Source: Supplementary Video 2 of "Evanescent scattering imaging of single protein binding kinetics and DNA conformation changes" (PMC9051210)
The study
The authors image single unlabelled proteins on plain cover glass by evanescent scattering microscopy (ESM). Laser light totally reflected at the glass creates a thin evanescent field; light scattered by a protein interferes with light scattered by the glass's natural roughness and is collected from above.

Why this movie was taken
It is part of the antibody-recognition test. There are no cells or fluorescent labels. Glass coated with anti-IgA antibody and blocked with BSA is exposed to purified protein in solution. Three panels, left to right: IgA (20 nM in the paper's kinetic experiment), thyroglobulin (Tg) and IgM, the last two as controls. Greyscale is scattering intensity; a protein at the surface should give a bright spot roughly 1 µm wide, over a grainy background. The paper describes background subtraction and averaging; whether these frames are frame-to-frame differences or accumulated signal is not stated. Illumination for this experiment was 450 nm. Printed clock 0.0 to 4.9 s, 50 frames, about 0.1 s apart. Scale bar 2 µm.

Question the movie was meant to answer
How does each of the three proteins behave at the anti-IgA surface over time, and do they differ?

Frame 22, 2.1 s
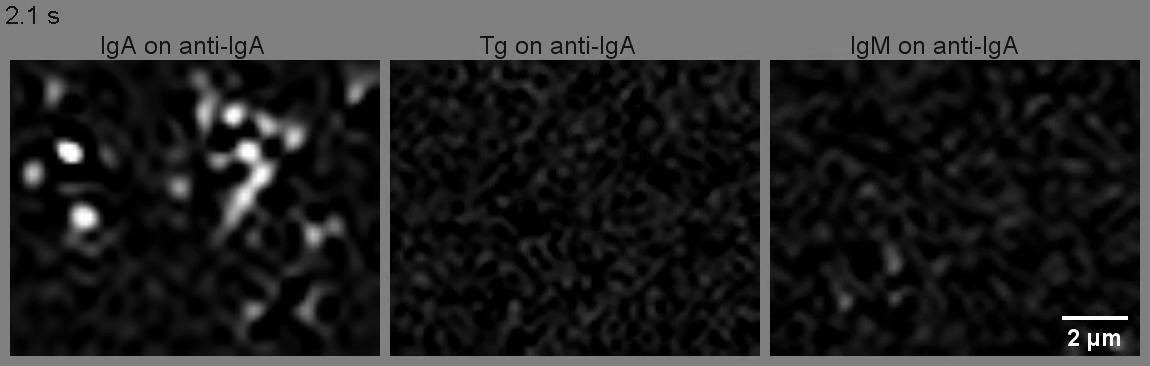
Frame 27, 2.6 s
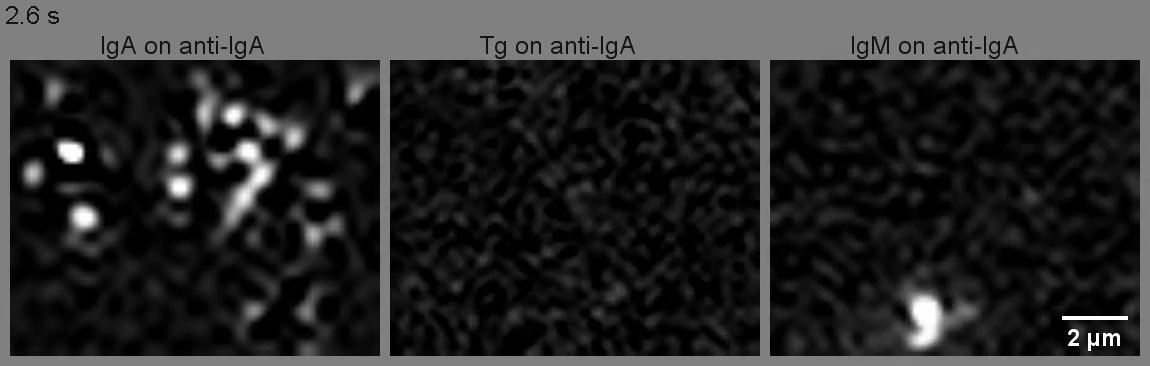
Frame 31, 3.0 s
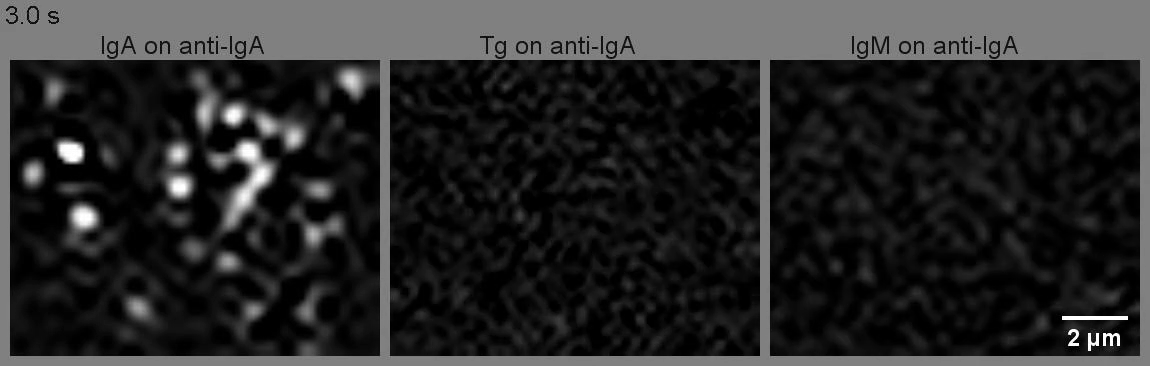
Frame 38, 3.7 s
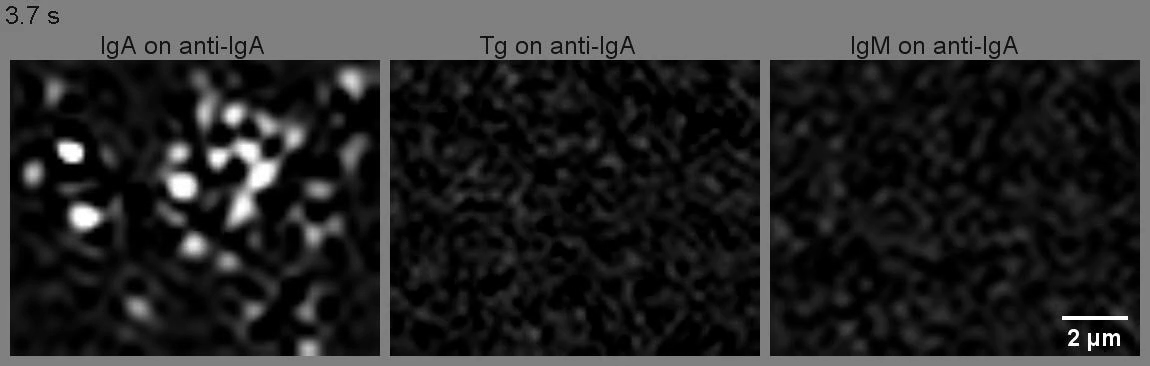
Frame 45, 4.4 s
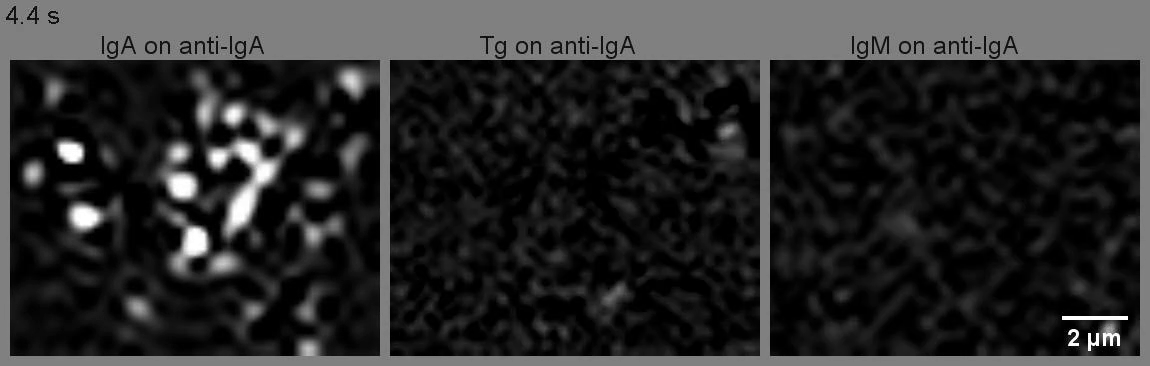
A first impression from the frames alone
A dark patch seems to flank the thyroglobulin contact before and after it, as if the reference contained the contact itself. Frames: the place where thyroglobulin brightens at 3.2-3.4 s looks unusually dark at 3.0, 3.5, 3.6 and 3.9 s, all within one roughly 1 s stretch of constant reference. The IgM surface may show a weaker parallel: dark patches at 0.0-0.1 s close to where a faint patch brightens at 0.2 s. Inference: if each reference is the mean of its own block, a brief contact leaves a negative imprint in the block's other frames, and a protein bound for the whole block is subtracted away. The control display would then suppress long-lived binding while the IgA display accumulates it. The departures within a block stay real, but the absence of long stays on the controls would prove little. A biological alternative is a particle hovering near the surface and scattering out of phase before and after touching.

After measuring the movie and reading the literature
Dark patch comes from the subtracted reference image
The dark patch beside one brief thyroglobulin contact is real in the displayed pixels, but it follows the single image subtracted from that ten-frame stretch, not an average containing the contact; what made that image brighter at this spot is untested.

Not testable here: signed signal at the site, because values below black are clipped and raw frames are not available. The cause of the patch is therefore inferred.

The movie asks whether thyroglobulin (Tg) and IgM only touch an anti-IgA surface while IgA stays. The first reader saw a dark patch around the Tg contact at 3.2-3.4 s and suspected that the contact had leaked into its own reference.

The patch is there, in 7 of 7 non-contact frames of one block, and in 1 of 5 Tg blocks. It covers 2393 px; matched subsets of other blocks reach at most 1586, and 0 of 100 noise simulations reach it [9, 34]. It starts with frame 31 and is gone at 41 [23]. Against it, shorter averages elsewhere give patches as large, including 3024 px late in block 1 [34].

The proposed block mean is wrong. In 15 of 15 control blocks, frames share about half of their noise variance (0.42-0.51), as subtraction of a single frame gives; a block mean gives -0.10 [7]. The contact's pattern is not printed in negative on its neighbours (+0.06 and +0.38; block mean predicts -0.83) [15], and a clearly dark contact site occurs in 1 of 5 Tg events [23].

So the broader idea survives: something was brighter at that corner in the reference, before the visible contact. An earlier visitor is possible, because the site is bright through the preceding block and black after the reset. But that excess flickers from the first frame, no arrival or departure is seen, and the site is among the most variable in the panel [23, 29, 34]. An unstable speckle is at least as likely. The hovering particle is not excluded, only unlikely. The IgM parallel fails [23].

For the controls the consequence is narrower than suggested. Tg is re-zeroed every 1 s and IgM mostly every 0.5 s while IgA accumulates [3], unlike the previous-frame subtraction in Methods and Supplementary Note 8 [12, 27]. A molecule already bound at a reset is hidden. One landing within a block should stay visible to its end, and 16 of 17 detected events had fallen below half their peak by then (Tg 4 of 5, IgM 12 of 12); one dim Tg spot had not, and another keeps a third of its peak [34]. Mostly brief contacts within blocks are thus seen; stays beyond a block cannot be judged. The paper reports brief contacts and maps the sites in Fig. 3j [16, 19].

The nearest opened paper already states that a molecule in the background vanishes or leaves an opposite-sign trace [31]. This is a processing imprint, a caution about comparing panels.

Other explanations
1. Reference is the mean of its own block (first reader's main idea), about 2%: predicts background correlation -0.10 and contact/flank pattern correlation about -0.83; measured +0.49 and +0.06 (before) / +0.38 (after) [7, 15]. It also predicts dark flanks at every contact; clear in 1 of 5 Tg events, weak in 1 of 12 IgM events, while most sites are brighter than the panel [23]. Result for it: the 33-35 event alone looks as it predicts at the contact pixels (1st-2nd percentile) [23].
2. Out-of-phase hovering particle, about 10%: the patch keeps to the 31-40 block at both ends, but that is two boundaries of one event; signed data are needed and missing.
3. Chance reference noise, about 10%: 0 of 100 simulations, but they assume uniform noise, and late block-1 frames give a larger patch (3024 px) [34].
4. Drift: gradual darkening of this corner in blocks 1 and 2 (16 to 9, 15 to 10) shows drift acts there; block 4 starts dark [9].

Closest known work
PMC8490154 (opened, [31]) is nearest: a landed molecule vanishes when it becomes part of the subtracted background, and a molecule that moves leaves an opposite-sign trace at its old place. Same: a reference containing a molecule hides it or prints it in negative. Different: mass photometry with a preceding-frame average or running median, not one frame reset per block. PMC8490153 (opened, [30]): sliding median background, which prevented localisation tests on immobilised particles. PMC12376538 (opened, [33]): differential plasmonic scattering images of binding and unbinding. PMC9051210 (source, opened). Left as new: only that these two control panels use block references not described in the passages I read.

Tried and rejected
Corrected from my first version: 'no detected contact lasts into a stretch's last frame' was too strong. Retest: 16 of 17 events are below half their peak in the block's last frame (Tg 4 of 5, IgM 12 of 12). The exception is a dim Tg spot at (233,222), detected at frame 46, already bright at frame 41 and still 44 at frame 50. The frame 18-19 event keeps a third of its peak to frame 20 (38, 99th percentile) [34]. Also corrected: the 2.4-fold size comparison used unequal frame numbers; matched, it is 2.4 times the largest median and 1.5 times the largest subset [34]. Rejected: block mean [7, 15]; last displayed frame of the previous block as reference (correlation -0.08 to +0.05 in Tg, where strong anticorrelation is expected) [7]; IgM parallel [23]. A first contact detector set too low flagged nearly all frames and was discarded [15]. Event lists depend on thresholds and exclude the IgM scale-bar area; site was chosen after the fact.

